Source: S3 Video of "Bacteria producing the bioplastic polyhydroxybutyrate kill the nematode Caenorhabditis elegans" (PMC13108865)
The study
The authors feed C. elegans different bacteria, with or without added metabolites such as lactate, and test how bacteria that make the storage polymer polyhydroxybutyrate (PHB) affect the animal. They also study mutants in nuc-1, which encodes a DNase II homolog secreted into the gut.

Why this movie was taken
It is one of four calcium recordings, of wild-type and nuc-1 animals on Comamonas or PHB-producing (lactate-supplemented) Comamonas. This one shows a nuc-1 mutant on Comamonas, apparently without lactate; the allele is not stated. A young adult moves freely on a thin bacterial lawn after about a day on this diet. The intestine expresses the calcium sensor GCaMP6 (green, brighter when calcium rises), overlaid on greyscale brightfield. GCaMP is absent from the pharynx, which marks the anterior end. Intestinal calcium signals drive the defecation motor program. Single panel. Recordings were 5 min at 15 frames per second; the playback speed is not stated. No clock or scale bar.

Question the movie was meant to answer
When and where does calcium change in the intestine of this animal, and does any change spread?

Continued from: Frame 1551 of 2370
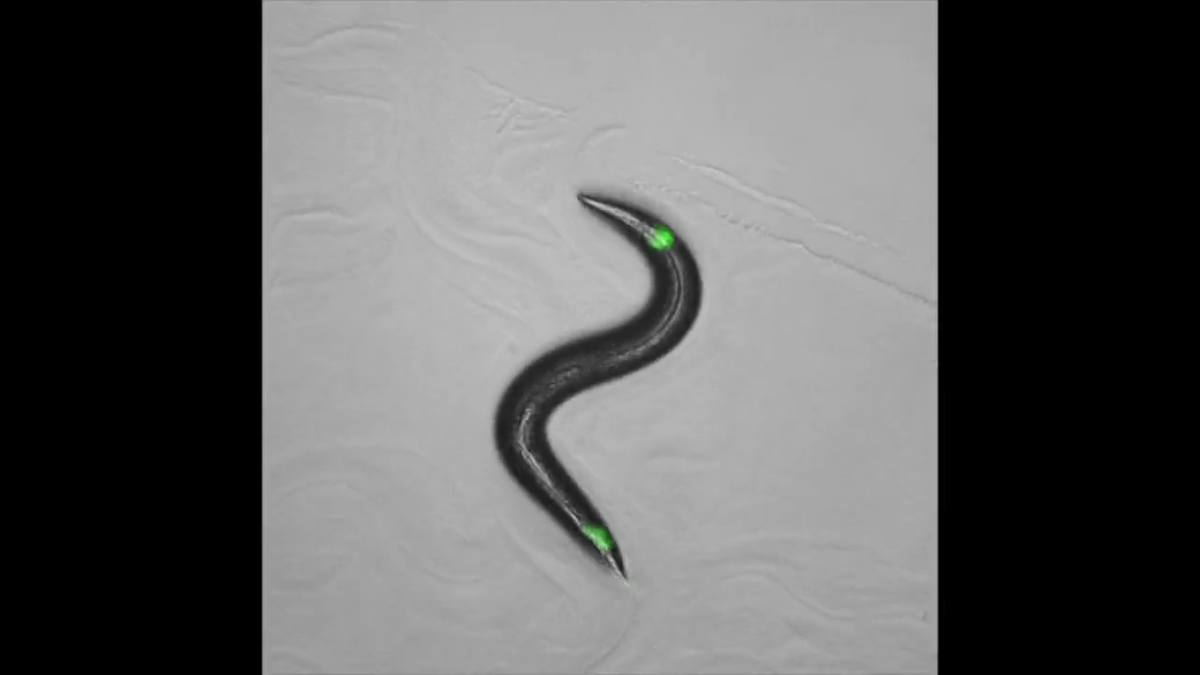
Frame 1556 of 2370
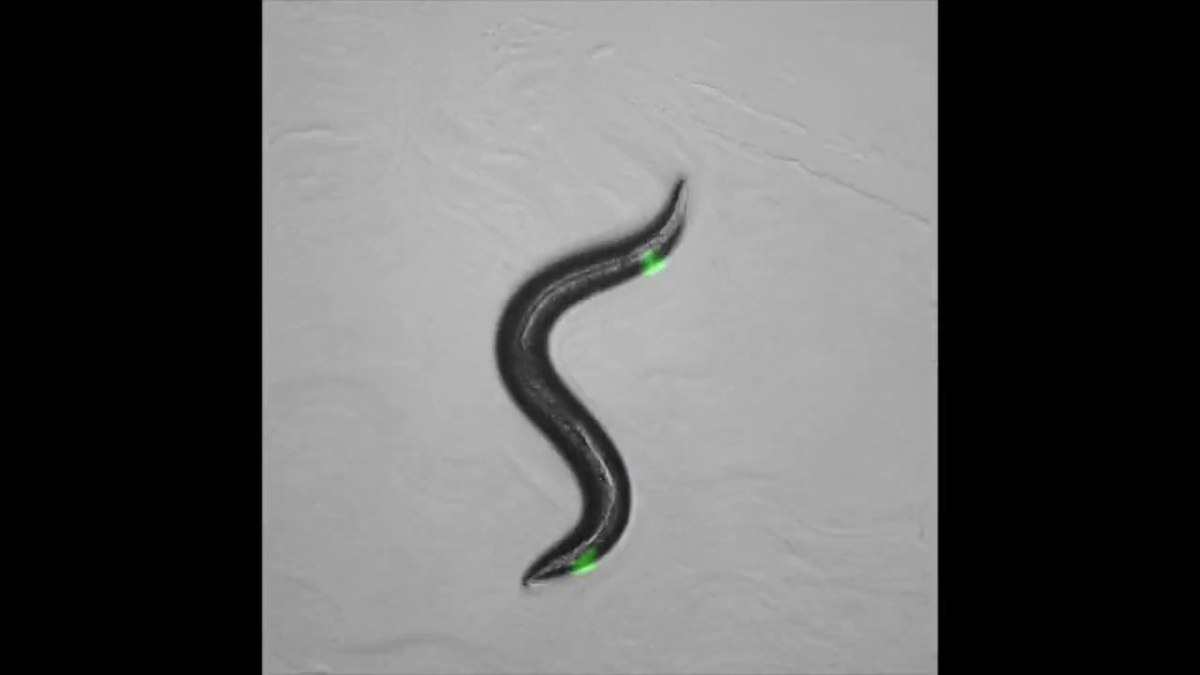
The intestine holds the same state over these five frames, a little over half a second. Calcium stays high in the first cells behind the pharynx and in the most posterior cells, and GCaMP is undetectable between them, so neither end has visibly recruited its neighbours yet. The paler parts of both spots should not be read as rising calcium, because fast movement shifts the sensor image off the dark body.

The visible change is in locomotion. The worm backs up again, tail-first: its body retraces the bends it occupied a moment earlier, and the head withdraws by roughly a fifth of a body length. In other work, directed locomotion is coupled to the defecation cycle and depends on intestinal calcium dynamics (PMC4657007). This reversal starts more than 4 seconds after the tail lit and is the second clear one while this pulse builds, so it may be linked to the pulse without marking tail activation itself. A spontaneous reversal cannot be excluded, and no posterior body contraction is evident.

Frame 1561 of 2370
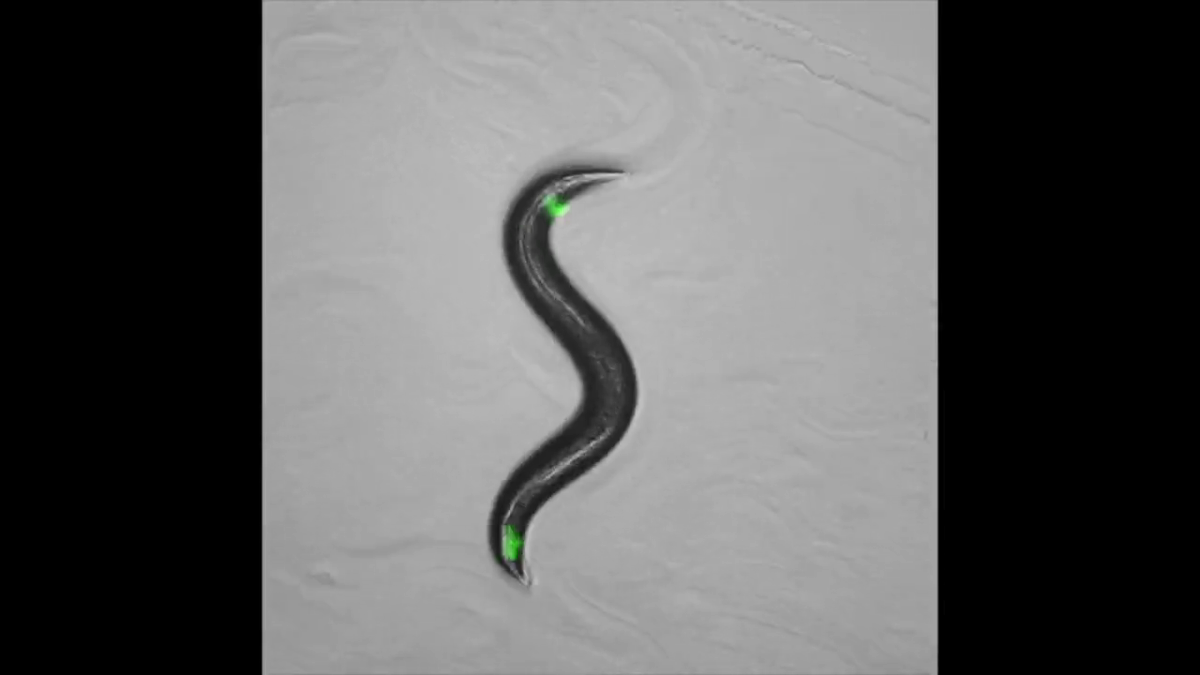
The worm sustains its reversal while both ends of the intestine keep their calcium high and the gut between them stays at rest. Relative to marks in the lawn, the tail leads and the head withdraws by about another fifth of a body length in roughly 0.6 seconds, if the movie spans five minutes. The body slides through bends that stay nearly fixed on the lawn, and the head leaves its earlier track empty ahead of it. In other work, AVA interneurons and A-type motor neurons drive such backward runs. This persistence makes a brief flinch unlikely, but does not show that intestinal calcium caused it.

GCaMP in the most posterior cells covers a slightly longer stretch of gut, possibly the first forward recruitment through gap junctions, but fast movement offsets the sensor image and could produce so small a change. The anterior signal stays compact, so no wave has yet visibly crossed the mid-gut.

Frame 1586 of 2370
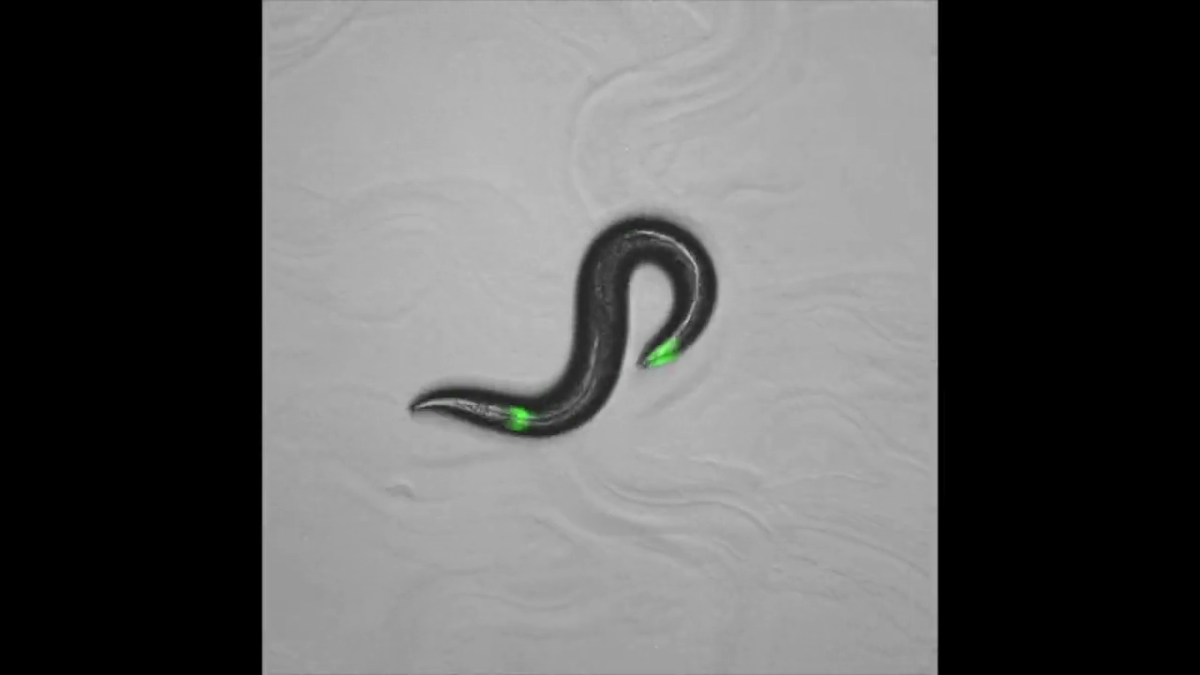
The worm ends its reversal with a deep omega-shaped turn and crawls off in a new direction, while its intestine stays active only at its two ends. After backing up briefly, the worm curls its head until it touches mid-body, then slides it past the tail; the body follows through the bend, so forward crawling has resumed. In other work, head motor neurons such as SMD and RIV shape this reorienting turn. Its timing within the pulse may be linked to intestinal calcium, but spontaneous reversals often end the same way.

GCaMP remains strong in the first cells behind the pharynx and the most posterior cells, with the gut between them dark. The slight lengthening at the tail has not clearly progressed, weakening it as evidence of forward recruitment. The tail has now been active for about 9 seconds without the spread to mid-body that came about 5 seconds after the tail lit last time, and within 1-2 seconds in the two pulses before. Gap-junction signalling has probably not yet brought the mid-gut to its IP3-receptor threshold.

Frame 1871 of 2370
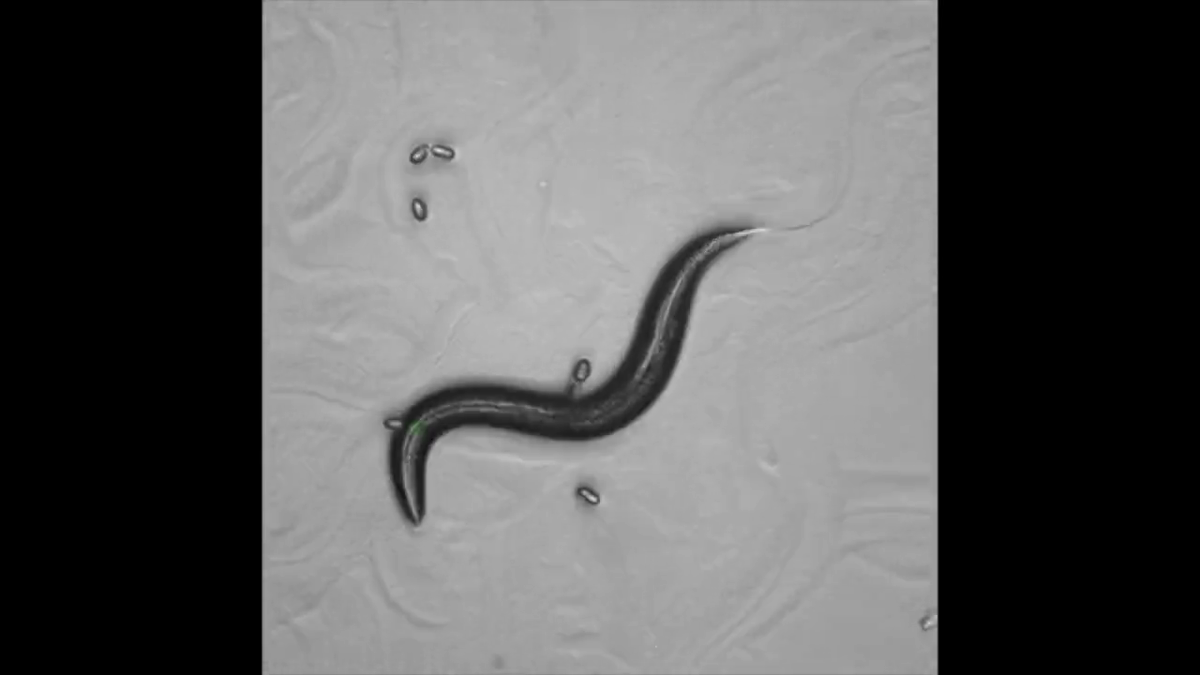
The fifth rise becomes a nearly full-length wave after all, the intestine recovers, and a sixth rise begins at the front. The mid-gut joins about 11 seconds after the tail lit, and then within about a second GCaMP is strong from tail to mid-body, with weaker patches behind the bright front cells; the usual dark stretch near mid-body is almost bridged. Because this delay was about 5 seconds last time and 1-2 seconds in the two pulses before, coupling or excitability of the middle cells probably varies between cycles. At the peak the body is about 7% shorter, consistent with posterior contraction. About 4 seconds later a small droplet-like outline lies just behind the tail, consistent with expulsion, as after the fourth pulse.

The front again clears before the tail. The gut stays dark while the worm crawls forward, then the anterior cells alone show a faint trace. This comes about 53 seconds after their previous onset, the longest interval so far, so the front-led rhythm persists despite the turn and the slower spread.

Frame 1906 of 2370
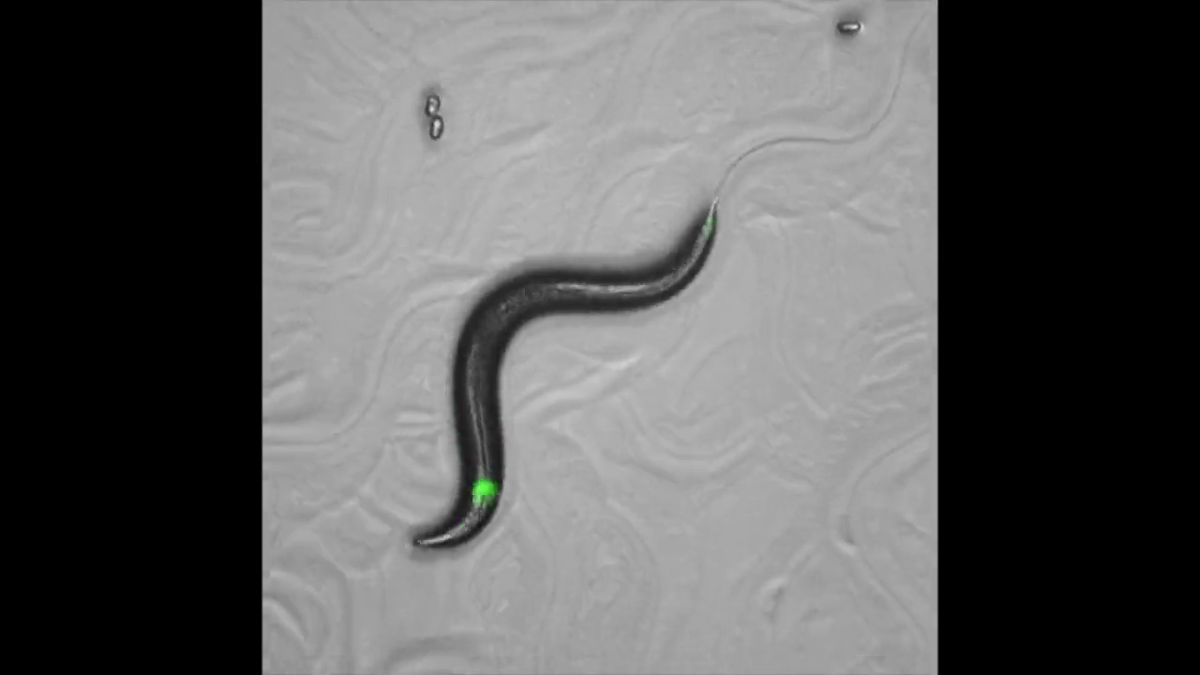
The intestine builds its sixth calcium pulse in the now familiar order, with the front first and the tail joining later. In the first cells behind the pharynx, GCaMP climbs from a faint trace to a strong, compact spot, rising faster in the second half. This acceleration would fit IP3 receptors being further activated by the calcium they release. The most posterior cells stay dark until the current frame, when a faint signal appears there, about 7 seconds after the front's first trace. The gut between remains dark, so no visible wave carried the signal to the tail.

The front has now led the tail in five successive pulses, by about 6-9 seconds. Two fully independent oscillators should drift apart, so earlier notes probably overstated the ends' independence. A sub-threshold signal through gap junctions, or a shared timing input, more likely keeps them in step.

The worm keeps crawling forward; the tail has lit too recently to show whether a reversal follows again.

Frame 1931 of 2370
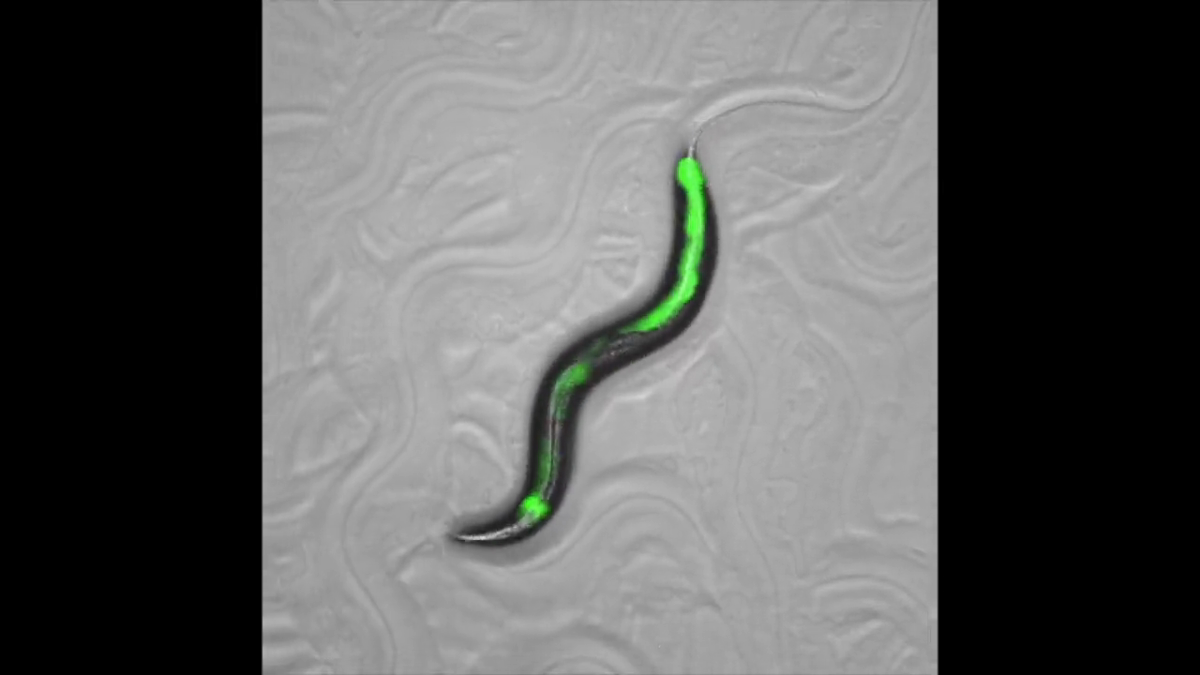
The intestine turns its sixth rise into a nearly full-length pulse, with activity spreading from both ends. GCaMP strengthens in the tail cells while a faint signal creeps backward from the bright front cells, before the mid-gut responds. The posterior signal then extends from the tail region to mid-body within about half a second, as patches fill the anterior half. Such an abrupt jump suggests regenerative IP3-receptor release relayed through gap junctions, with middle cells already close to threshold. A dark stretch near mid-body nearly closes, so a true junction of the two fronts is unproven. The anterior half stays weaker than the posterior half and fades first, while the tail half stays strong.

As the wave peaks, the tail becomes blunt and the body is about 8% shorter, consistent with posterior body contraction. The worm slows but does not reverse, as in the fourth pulse, so backing up is not an obligatory part of each pulse.

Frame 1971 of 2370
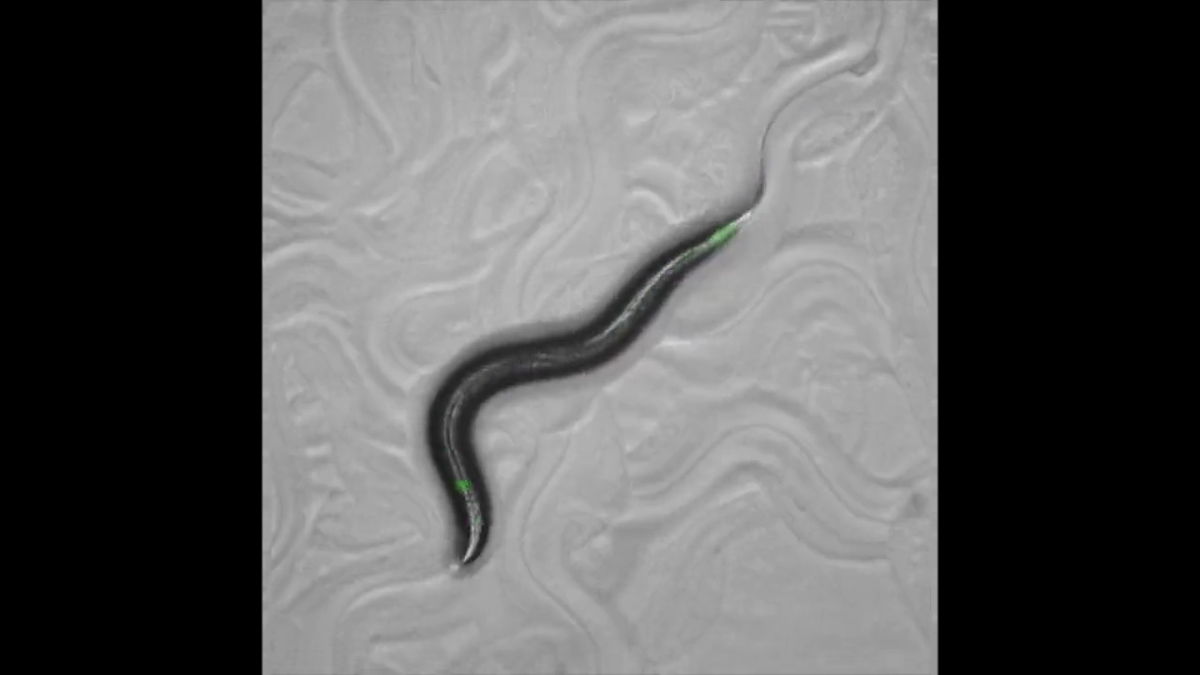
The intestine recovers from its sixth pulse, and the worm probably completes the motor program by expelling gut contents. GCaMP fades first in the patches behind the front cells, then dims from mid-body back toward the tail, until only weak signals remain at both ends after about 5 seconds. The middle cells joined late and clear early, so their release is briefest. SERCA uptake probably ends it, while the end cells start sooner and clear more slowly.

About 3 seconds after the blunt-tailed wave peak, a small lump appears on the lawn just behind the gut's end, where the anus had been moments before, and stays there as the worm crawls on. That place and timing fit expulsion, and similar marks followed the fourth and fifth peaks after about 3-4 seconds, which makes a lump merely uncovered by the passing body less likely. In other work, intestinal calcium triggers release of the peptide NLP-40, which activates AVL and DVB neurons to drive expulsion, and these neurons fire about 3 seconds after the gut wave (PMC9120479).

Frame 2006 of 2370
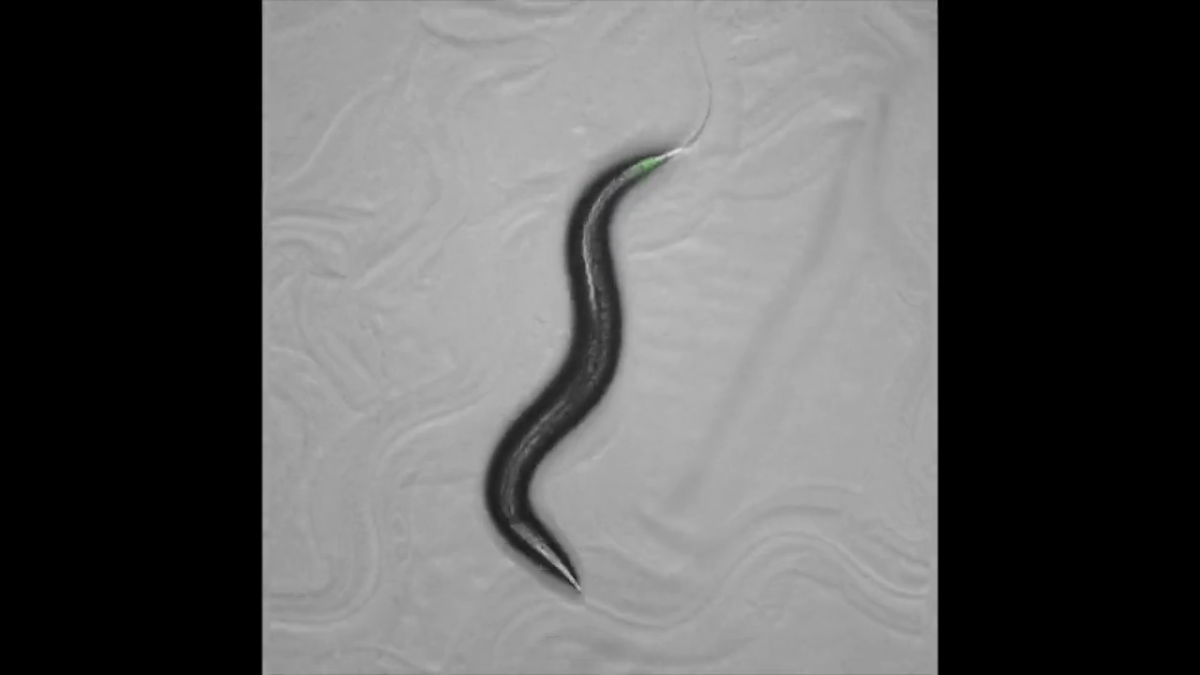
The intestine continues recovering from its sixth pulse, with the front cells returning to rest while the tail cells still hold raised calcium. GCaMP behind the pharynx shrinks from a compact spot to scattered traces, and is gone within about 2-3 seconds. In the most posterior cells it shortens to a compact patch that flickers as the body bends but remains clear.

This repeats the front-before-tail clearing of most earlier pulses. The front also lit about 7 seconds before the tail, so the tail may simply run later in its cycle rather than remove calcium more slowly. Prolonged IP3-receptor release there, or more sensor, could also explain it. The mid-gut stays dark, so the remaining tail calcium does not visibly start another wave, probably because neighbouring IP3 receptors are still refractory. The worm keeps crawling forward without another reversal.

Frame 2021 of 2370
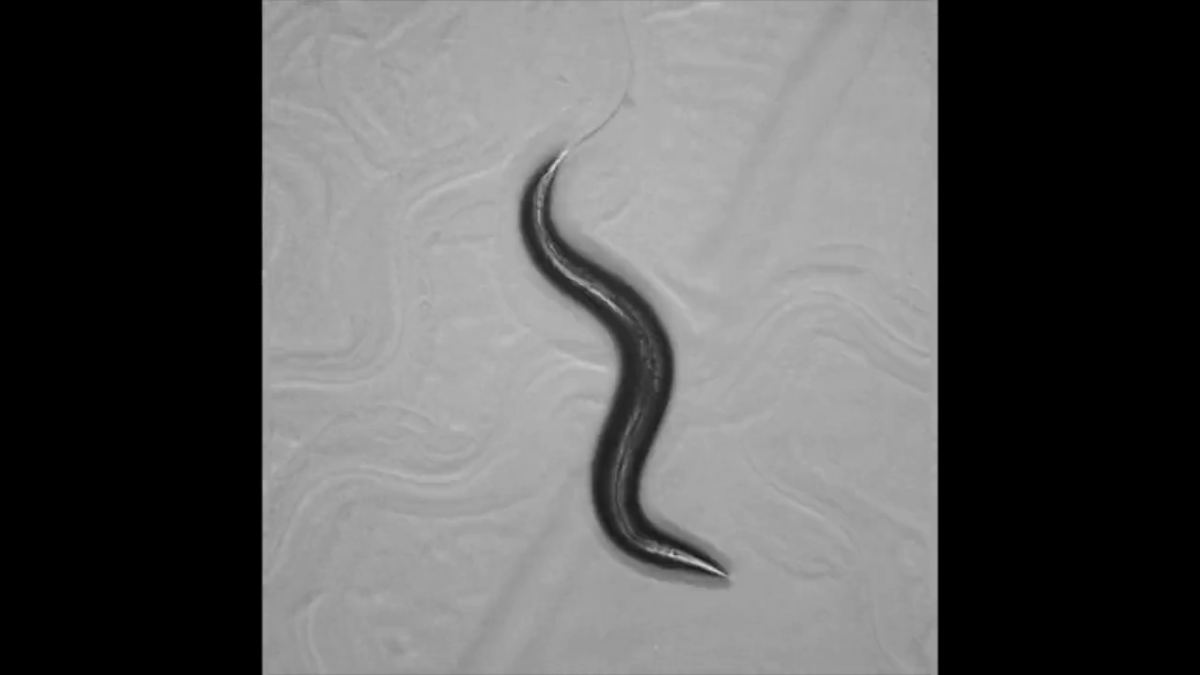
The intestine finishes its sixth calcium pulse as its last active cells, those nearest the tail, return to rest. GCaMP there fades from a clear patch to a faint trace, then becomes undetectable within about 1.3 seconds, if the movie spans five minutes. The mid-gut and front stay dark, so the remaining tail calcium starts no visible new wave.

The final drop at the tail is about as quick as the one at the front, and the tail's visible signal lasted about 14 seconds, no longer than the front's. This weakens the earlier suggestion that the tail cells remove calcium more slowly; they probably just start and stop later. As IP3-receptor release ends, SERCA uptake probably finishes the recovery, although the display threshold can make a smooth decay look abrupt.

The worm keeps crawling forward, covering about half a body length, so clearance is not accompanied by a reversal or a visible pause.

